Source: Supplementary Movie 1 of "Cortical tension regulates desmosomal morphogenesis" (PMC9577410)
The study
The authors reduce actomyosin activity with drugs in cultured epithelial cells, human HaCaT keratinocytes and canine MDCK cells, and examine the turnover of fluorescently tagged proteins of desmosomes (cell-cell junctions that anchor keratin filaments).

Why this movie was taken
It belongs to the initial testing of the myosin II inhibitor para-nitro-blebbistatin in live imaging, here at a high dose (20 µM). Living HaCaT keratinocytes co-express DspI-mApple (desmoplakin I, a desmosomal plaque protein; left panel, grey) and Dsg2-mCerulean (desmoglein 2, a desmosomal transmembrane cadherin; middle panel, grey). The right panel is the merge: DspI magenta, Dsg2 green, overlap white. mCerulean is excited with blue light (about 458 nm), mApple at 543 nm. Dotted structures at cell-cell borders carrying both markers are desmosomes. Each frame is a maximum intensity projection of the 5 lowest confocal planes (z = 0 to 2 µm). The printed clock (min:s) runs from 00:00 to 59:30, about 30 s per frame. The drug is added after about 15 min; a label then appears. Scale bar 5 µm.

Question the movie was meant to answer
What does each of the two fluorescence channels show before and after the drug is added?

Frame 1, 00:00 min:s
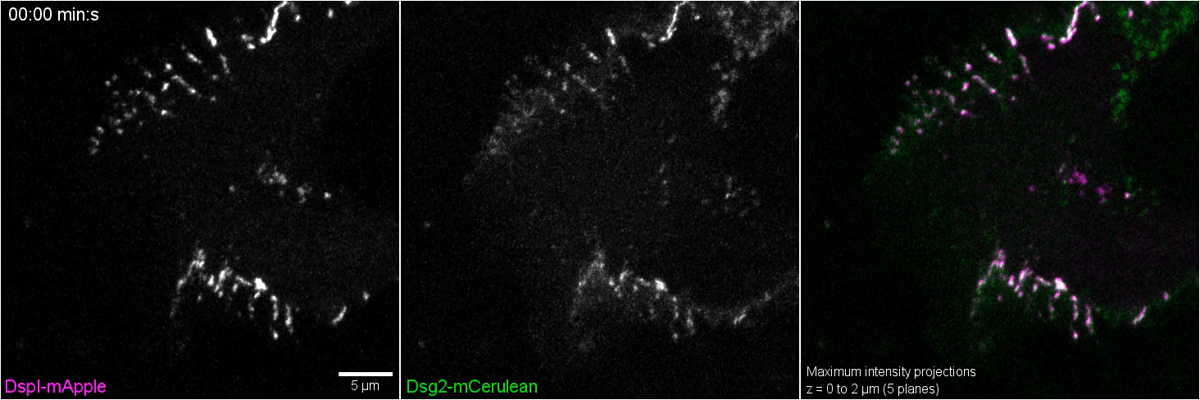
These HaCaT keratinocytes are held together by desmosomes. In each one, desmoglein 2 (Dsg2) spans the membrane to bind cadherins on the neighbouring cell, while desmoplakin I (DspI) links the plaque inside to keratin filaments. Actomyosin is invisible here, but in epithelia myosin II keeps the cortex under tension, and that tension may affect how desmosomal proteins are delivered, clustered and exchanged. The experiment will inhibit myosin II with a high dose of para-nitro-blebbistatin and follow both proteins; these first 15 minutes are the untreated baseline.

At the start the junctions are assembled. Along two borders of the central cell, DspI and Dsg2 coincide in bright dots and short bars, as expected of desmosomes. Many bars lie across the border rather than along it, probably where neighbouring cells overlap near the substrate and actin pulls on the contact.

The two proteins differ away from these plaques. Dsg2 also forms a faint haze around the borders, probably unclustered cadherin in the membrane, and grainy clusters inside cells that are probably secretory or endocytic compartments. DspI has little haze, but a group of puncta in the cell interior carries only weak Dsg2; these could be plaque precursors or internalised remnants, which one frame cannot separate.

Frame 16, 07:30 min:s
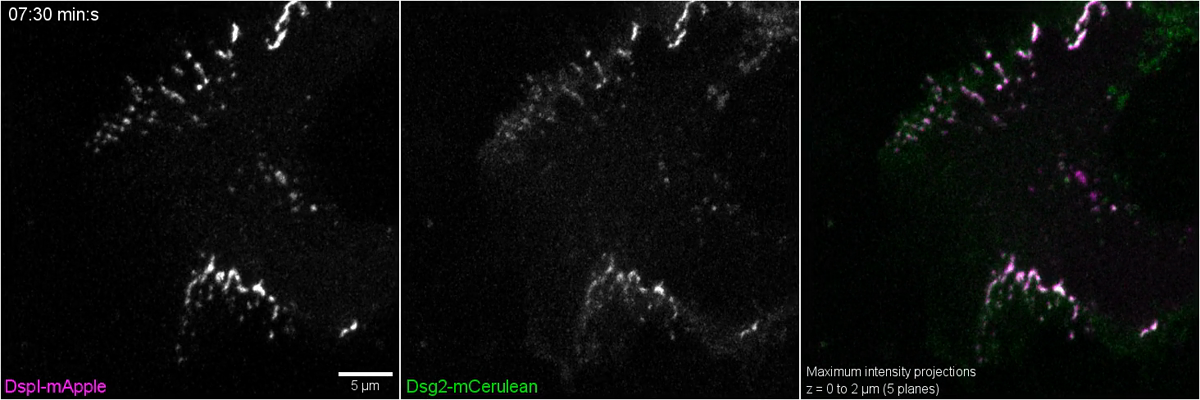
Before any drug, these junctions are already being remodelled, while the individual desmosomes mostly stay intact. Along the lower border, neighbouring bars draw together over several minutes into a more continuous chain, and the outlying bars reaching under or over the neighbouring cell shorten and dim. A small plaque beside the isolated bar weakens and is no longer distinct; it may have merged, dissolved or left the imaged depth. DspI and Dsg2 shift together throughout, so plaque and cadherin move as one unit, probably carried by actomyosin pull and small movements of the cell edges.

The internal pools behave differently. Grainy Dsg2 clusters beside the central cell's nucleus, on the side facing the upper border, rearrange from minute to minute. The group further from the border becomes sparser while the one nearer to it does not, which fits mobile membrane compartments, perhaps Golgi-derived or endosomal. The interior DspI puncta largely keep their positions, so they are probably tethered, perhaps to keratin, and show no visible delivery to the border. Drug effects must therefore be judged against this slow baseline remodelling.

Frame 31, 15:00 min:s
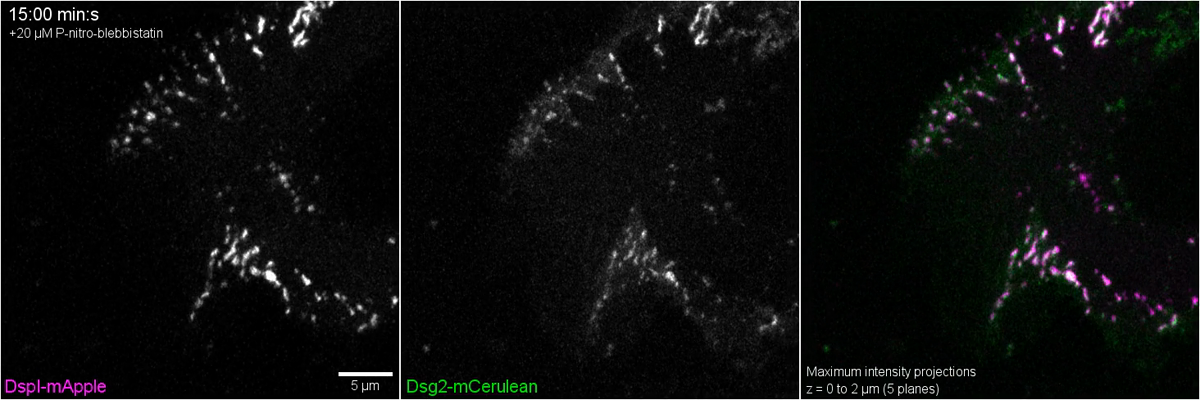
Until the last half minute this is still untreated remodelling: the junctions move and split while DspI and Dsg2 stay together in most plaques. The left ends of both borders shift 1–2 µm toward the cell's interior puncta, which hardly move, so the contacts themselves are travelling, probably with cell-edge movement and actomyosin pull. At the apex of the lower border, from about 10 minutes, the chain opens into separate slanted bars, so the consolidation I described earlier was temporary.

As the drug goes in, between 14:30 and 15:00, a row of DspI-rich plaques with weak Dsg2 suddenly fills the gap leading to the formerly isolated bar, while DspI brightens slightly in other parts of the junctions too. Simultaneous assembly along so much border within half a minute is unlikely. More probably, adding liquid shifted the focus, or the cell edge settled, bringing existing desmosomes into the imaged 2 µm. It is too early to credit myosin inhibition.

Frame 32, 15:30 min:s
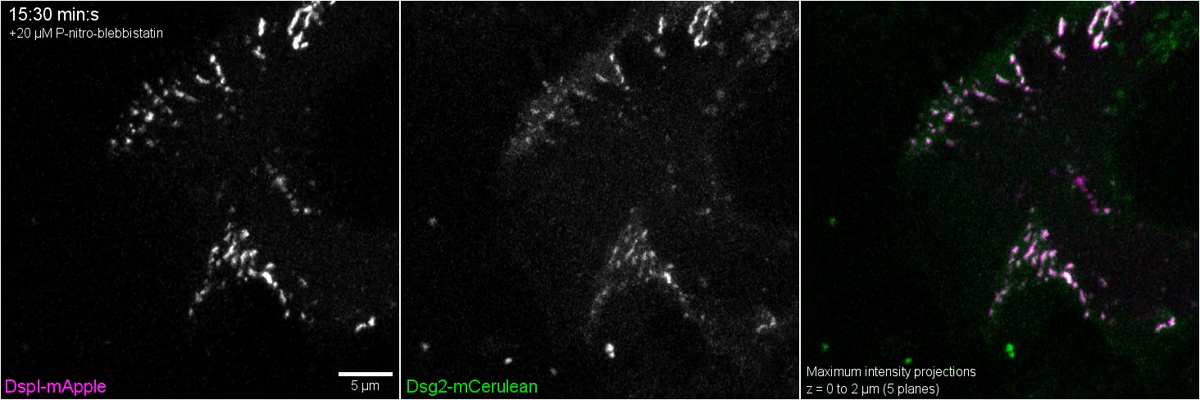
The desmosomes show no convincing response within this first half minute of drug. The slanted bars at the apex and the paired DspI/Dsg2 plaques along both borders persist nearly in place, so adhesion and plaque linkage hold.

The DspI-rich row that filled the gap at 15:00 is almost entirely gone, while the bar beyond it remains bright. So brief a return argues against assembly followed by dissolution and supports my earlier reading that a focus or cell-edge shift briefly exposed plaques lying outside the imaged depth.

Compact spots brighten in the Dsg2 channel away from the borders. Two, beyond the central cell's free margin, are not new: they have been there since the start, faint in both channels, and become two to three times brighter only in the Dsg2 channel. They are probably debris that is now binding fluorescent drug. Another, over the lower cell, was barely detectable at 15:00 and small ones appear nearby; these are probably precipitated drug, which would fluoresce under blue excitation. Rapid Dsg2 internalisation could not account for spots lying outside the cells.

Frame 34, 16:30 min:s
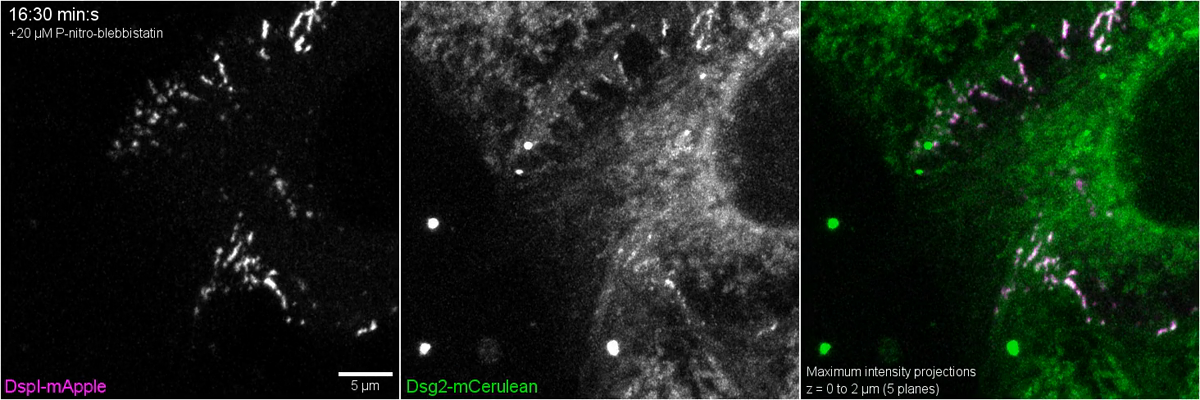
The cells are probably taking up para-nitro-blebbistatin, and the drug, rather than Dsg2, now dominates the mCerulean channel. Within one minute a diffuse signal rises steeply through the central cell and its neighbours, strongest around the nucleus and mottled elsewhere, while a large rounded region, probably the nucleus, stays dark. New Dsg2 could not be made and matured this fast, and the small junctional pool could hardly supply so much signal. A lipophilic drug partitioning into ER and other internal membranes, fluorescing under blue excitation, fits better.

The compact spots are of two kinds. The two bodies beyond the central cell's margin stay where they were before drug and are now intensely bright, so they are existing debris loaded with drug. Several others come and go within 30 seconds, as drifting aggregates would; precipitates of this compound have been seen to fluoresce under about 470 nm light (PMC4886532).

DspI shows no comparable haze, and its plaques persist along both borders, so desmosomes remain assembled. The fading contrast of Dsg2 in these plaques cannot be read as cadherin loss, and drug entry does not yet show an effect of myosin inhibition.

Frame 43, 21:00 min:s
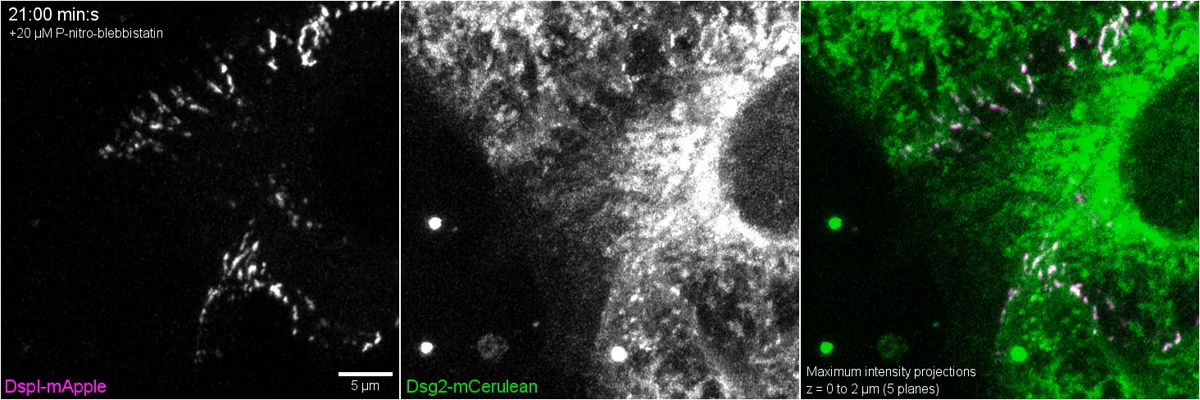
The central cell reverses direction: its nucleus, interior DspI puncta and lower border slide together about 1–1.5 µm toward the lower cell, whereas the lower border's apex had been moving the other way before drug. The debris outside the cells does not follow, so the cell itself is moving. Loss of myosin pull could release it like this, but the added liquid might also have disturbed it.

The plaques persist. At the outer end of the upper border, scattered plaques resolve into longer, parallel slanted bars, and that end advances roughly 1 µm outward. The lower border's outer limb becomes a clearer chain of dots. From about 19:30 faint DspI also returns in the gap that briefly filled at 15:00.

Drug keeps loading into internal membranes: the mCerulean channel climbs most steeply until about 17:30, then more slowly. The haze resolves into a coarse network with rounded bright bodies, probably ER plus vesicles or lipid-rich compartments, while the nucleus stays comparatively dark. Most junctional Dsg2 is now buried, so its turnover cannot be read here.

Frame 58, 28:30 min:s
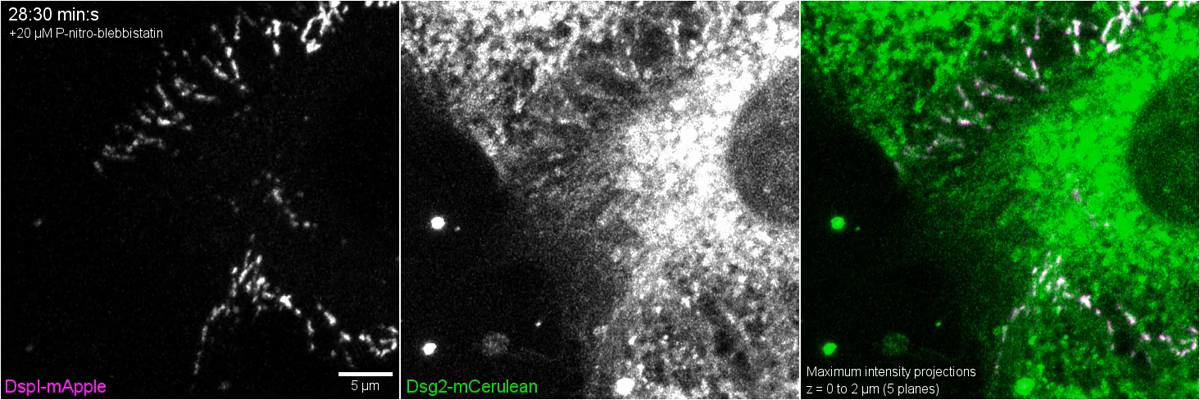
Desmosomes fill a stretch of the lower border that had looked empty. Between about 22:00 and 25:30 DspI plaques reappear in the gap between the inner limb and the isolated bar, and by 28:30 they form a continuous chain. Their arrangement resembles the row glimpsed at 15:00, so existing desmosomes have probably moved into the imaged depth, though new assembly could add to them. Meanwhile the cell's slide toward the lower cell ends near 24:30, and nucleus and interior puncta spring back almost 1 µm by 28:30. Cell movement could therefore be what exposes these plaques. Along the upper border, DspI gradually joins into longer slanted bars, and some stand out in the Dsg2 channel too, so plaque and cadherin stay paired there.

Drug signal still rises slowly in the cells. From about 24:30 fine fibres show beside the lower cell's free edge, where a cell-free gap opens by 28:30, probably as that margin withdraws. The upper neighbour's free edge becomes a smooth arc.

Large drug aggregates drift past within a minute or so. One over the lower cell instead creeps 2–3 µm away from the border, so it is probably attached to, or taken up by, that cell.

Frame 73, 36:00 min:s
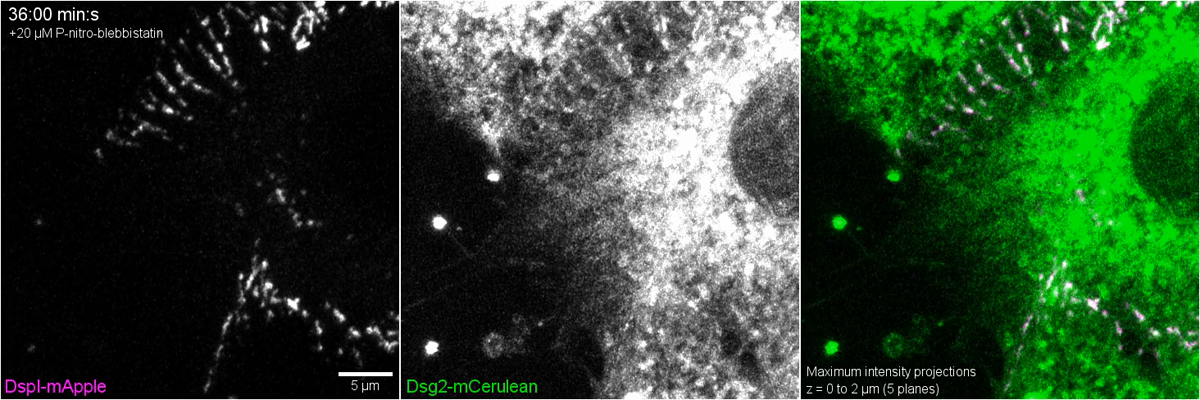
The junctions continue to reorganise without coming apart, more than 20 minutes into drug, and then quieten. Along the upper border, irregular DspI clusters gradually resolve into a ladder of slender, nearly parallel bars, while the lower border's outer limb tightens from separate dots into an almost continuous straight line. From about 30:00 the cell body no longer slides: the interior puncta barely move and plaque patterns change far less from minute to minute than they did before drug. Gradual alignment of existing plaques, perhaps along keratin bundles as the overlapping edges relax, fits better than a burst of assembly. Slower movement is what reduced contractility might produce, but without an untreated control neither can be pinned on myosin inhibition.

Drug loading rises only slowly now. The upper neighbour's smooth arc narrows to a pointed tip by about 35:00, so that arc was transient and is weak evidence for a changed cortex. Faint thin lines now also extend beyond the central cell, probably retraction fibres or fine protrusions whose membrane holds drug. Aggregates drift through at 32:00 and again between 34:30 and 36:00, and the one creeping over the lower cell leaves the field.

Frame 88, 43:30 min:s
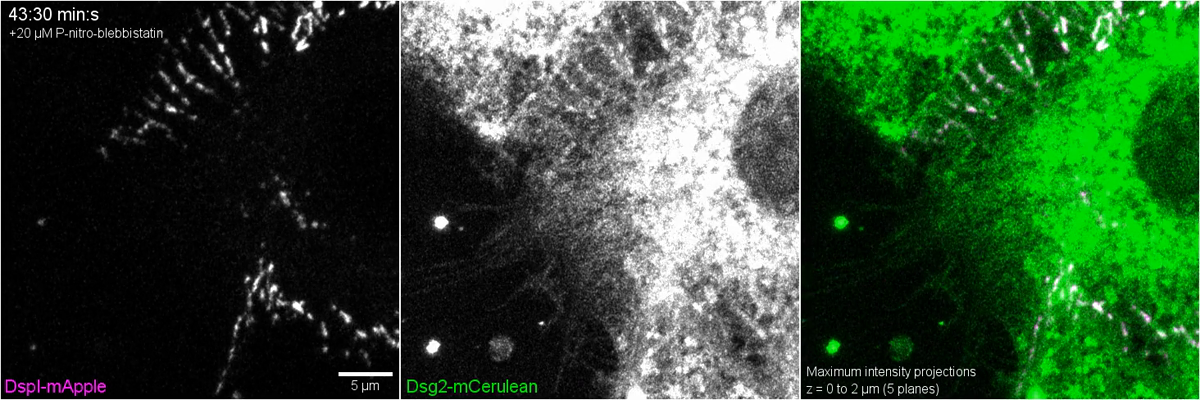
The desmosomes are now strikingly stable while the free cell edge is changing. DspI bars along the upper border keep almost the same order and spacing, the interior puncta hardly move, and the lower border changes little, with dots on its inner limb joining slightly. The earlier alignment has therefore largely settled. A matching thin line intermittently stands out in the drug-filled Dsg2 channel along the lower border, consistent with cadherin remaining in the plaques.

At the central cell's free margin, the few faint, straight fibres become a more numerous set, branched or star-shaped in places, clearest from about 41:00. In other cells, blocking myosin II impairs tail retraction and favours thin, branched processes, so this may reflect weakened contractility. Drug staining could also simply be revealing existing fibres. The upper neighbour's pointed tip shortens and becomes blunter, so its edge still moves. Aggregates still come and go, beside the lower cell at 38:30 and 41:00.

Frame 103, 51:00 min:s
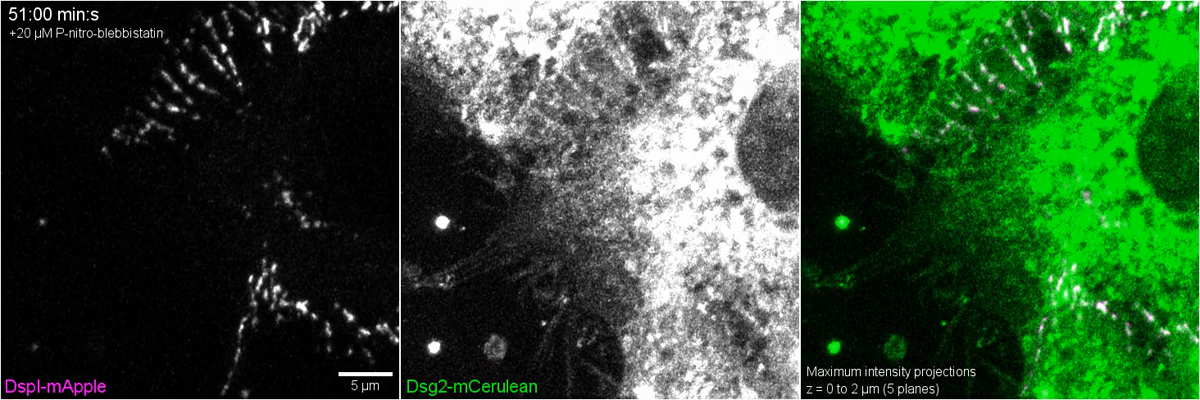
The desmosomes stay assembled while the cell's free margin and drug-filled interior keep changing. DspI bars along the upper border hold their ladder-like order, and matching stripes show through the Dsg2 channel, consistent with retained cadherin, though drug in overlapping membranes could add to them. At the lower border's apex, joined bars separate slightly into short parallel ones, as they did before drug, so local remodelling continues.

At the central cell's free margin, scattered fibres gather from about 46:00 into a tapering, branched process, with bright vesicle-like material near its end by 51:00. Fine protrusions also appear beside the upper neighbour's tip. These changes are more than static fibres being revealed by staining, and fit weakened contractility, though without a control they do not prove it.

Around the nucleus, small round drug-poor areas become more distinct from about 47:00 and persist. They are probably vacuoles or other organelles that exclude the drug, perhaps an early sign of stress from the drug or the blue light.

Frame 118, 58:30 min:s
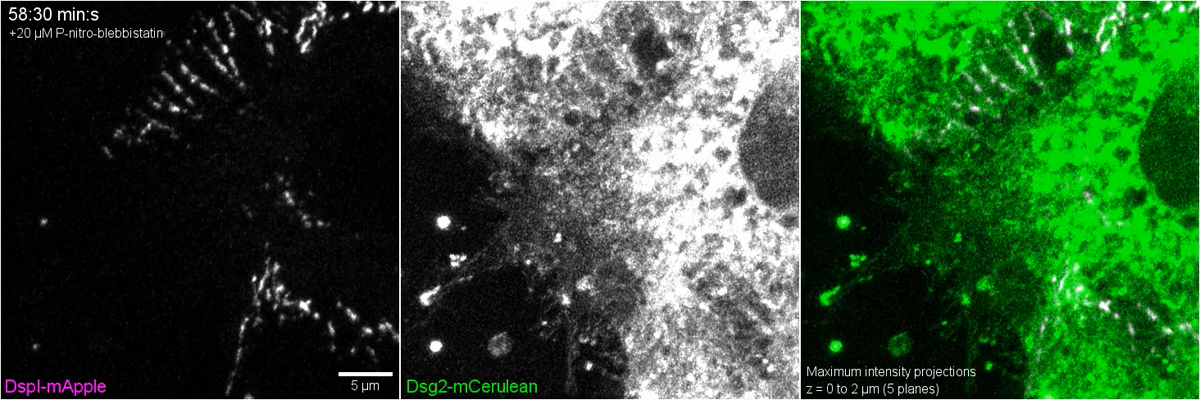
The junctions stay assembled while the central cell's free margin partly retracts. Its broad, branched process narrows from about 52:30 into thin strands, which end by 54:00 in a bright, bulbous tip that barely moves afterwards. The tip is probably still attached to the substrate while the membrane behind it withdraws, so some retraction continues despite the inhibitor. From 53:00 a rounded, drug-stained body about 6 µm across drifts in beside the lower cell, breaks into smaller pieces by 55:30, and bright pieces then lie along this margin. Many of the spots gathering there are therefore probably captured debris, though drug-loaded membrane could contribute.

The drug-poor round bodies near the nucleus persist in similar number, and the largest darkens and grows slightly. That fits vacuoles but does not separate drug toxicity from light damage.

DspI keeps its ladder of bars and its lower chain, with only small changes at the apex, and the interior puncta stay put. The two fixed bodies outside the cells, faint in both channels before drug, are now six to seven times brighter in the DspI channel, so a little drug signal does reach it. Cytoplasmic DspI haze has not clearly risen, so DspI remains readable for nearly 45 minutes, whereas Dsg2 intensity and turnover do not.

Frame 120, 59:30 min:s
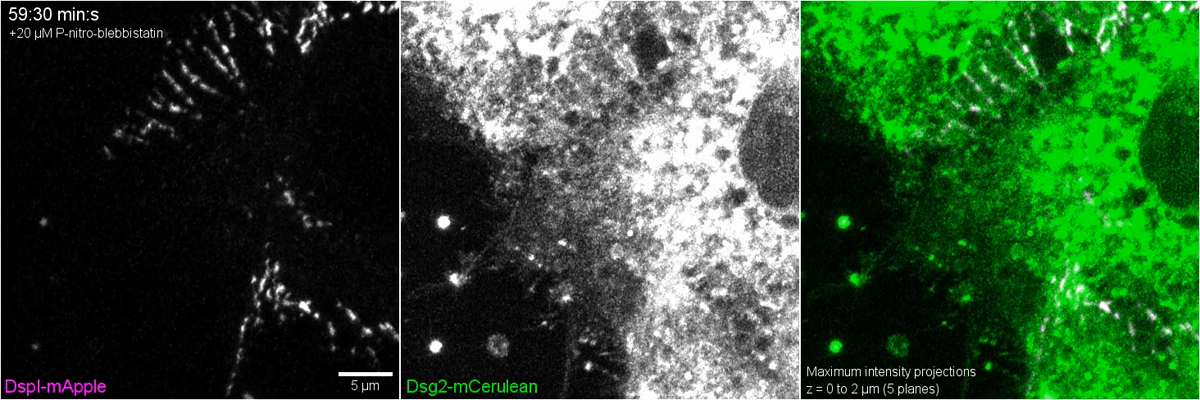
The desmosomes hold to the end of the recording while the central cell's free margin recoils. Its bulbous tip, which I described as probably anchored, lets go: between 58:30 and 59:00 it jumps about 3 µm toward the cell, then stays put, with a faint thread trailing outward like a retraction fibre. So fast a move, followed by a stop, suggests detachment and release of stored tension, from membrane elasticity or residual contractility. The neighbouring cluster is gone by 59:30; it may have been absorbed by the tip or drifted off. Vesicle-like spots along the margin keep shifting.

DspI shows the same ladder, lower chain and interior puncta as at 58:30, so about 45 minutes of drug did not visibly dismantle plaques. Before drug, both channels report paired desmosomal proteins; afterwards only DspI does so reliably, because the mCerulean channel mostly reports fluorescent drug in membranes and aggregates. Normal-looking plaques do not exclude altered protein exchange.

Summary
Desmosomes join these keratinocytes: Dsg2 binds across the border and DspI links the plaque to keratin, while myosin II, unseen here, tenses the cortex. From 00:00 to 14:30 the two proteins moved together as plaques drifted, merged and split along both borders of the central cell, so remodelling preceded the drug. By 15:30, plaques were unchanged, but pre-existing debris outside the cells brightened in the Dsg2 channel and probable drug precipitate appeared. From 16:00–16:30 the cells apparently took up fluorescent drug; signal climbed most steeply until about 17:30, filling the cytoplasm and leaving the nucleus darker. After drug, nucleus, interior puncta and lower border slid about 2 µm toward the lower cell until 24:30, then partly sprang back. DspI plaques persisted, and between 22:00 and 28:30 they filled a gap in the lower border, probably by entering the imaged depth. They aligned into a ladder along the upper border and a straighter file on the lower border's outer limb; from about 30:00 movement slowed markedly. Fibres at the free edges, first seen near 24:30, became branched processes from about 41:00 and partly retracted after 52:30; one tip recoiled near 59:00. Weakened contractility could contribute to these changes, but no untreated control shows it.

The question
Before drug, both channels report desmosomal proteins: DspI and Dsg2 coincide in most border plaques, with additional Dsg2 haze and intracellular clusters and interior DspI-rich puncta (00:00, 14:30). After drug, DspI still shows discrete plaques to 59:30, whereas the mCerulean channel is swamped by cytoplasmic signal and bright extracellular bodies (16:30 onward; clear at 28:30, 43:30 and 59:30). Its speed, location and absence from the DspI cytoplasm point to blue-excited drug fluorescence, not new Dsg2. Precipitates of this compound are known to be visible under about 470 nm light (PMC4886532). Leakage into the DspI channel is small: extracellular debris, visible in both channels from the start, slowly brightens there after drug. The movie answers clearly what each channel shows. The drug origin is strongly inferred, since no unlabelled, drug-treated cells are shown. Dsg2 behaviour and protein turnover remain unanswered.

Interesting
After drug the cell slides, recoils, and then nearly stops, while DspI plaques become an ordered ladder across the upper border (16:30–43:30). Relaxed tension, overlapping edges or keratin bundles might explain this. The movement and alignment are clear, their cause uncertain. Imaging keratin and actin with vehicle, a lower dose and a non-fluorescent myosin inhibitor would test this.

The interior DspI-rich puncta persist as a recognisable group for the whole hour, with little Dsg2 visible before drug. They travel about 2 µm and partly back together with the nucleus, so they are probably anchored to the cell's inner framework rather than to the border. They may be keratin-tethered plaque material or internalised remnants. Persistence is clear, identity uncertain. Keratin and endosome markers, surface labelling of Dsg2, and photobleaching would separate these options.

Round, drug-poor bodies become distinct near the nucleus from about 47:00 and persist to the end. They may be vacuoles or lipid-poor organelles, reflecting drug or light stress, although this derivative is reported to lack blebbistatin's blue-light and cell toxicity (PMC4886532). I am fairly sure they appear, but staining could reveal pre-existing bodies. Lysosome and ER markers, drug without blue light, blue light without drug, and washout would distinguish these causes.

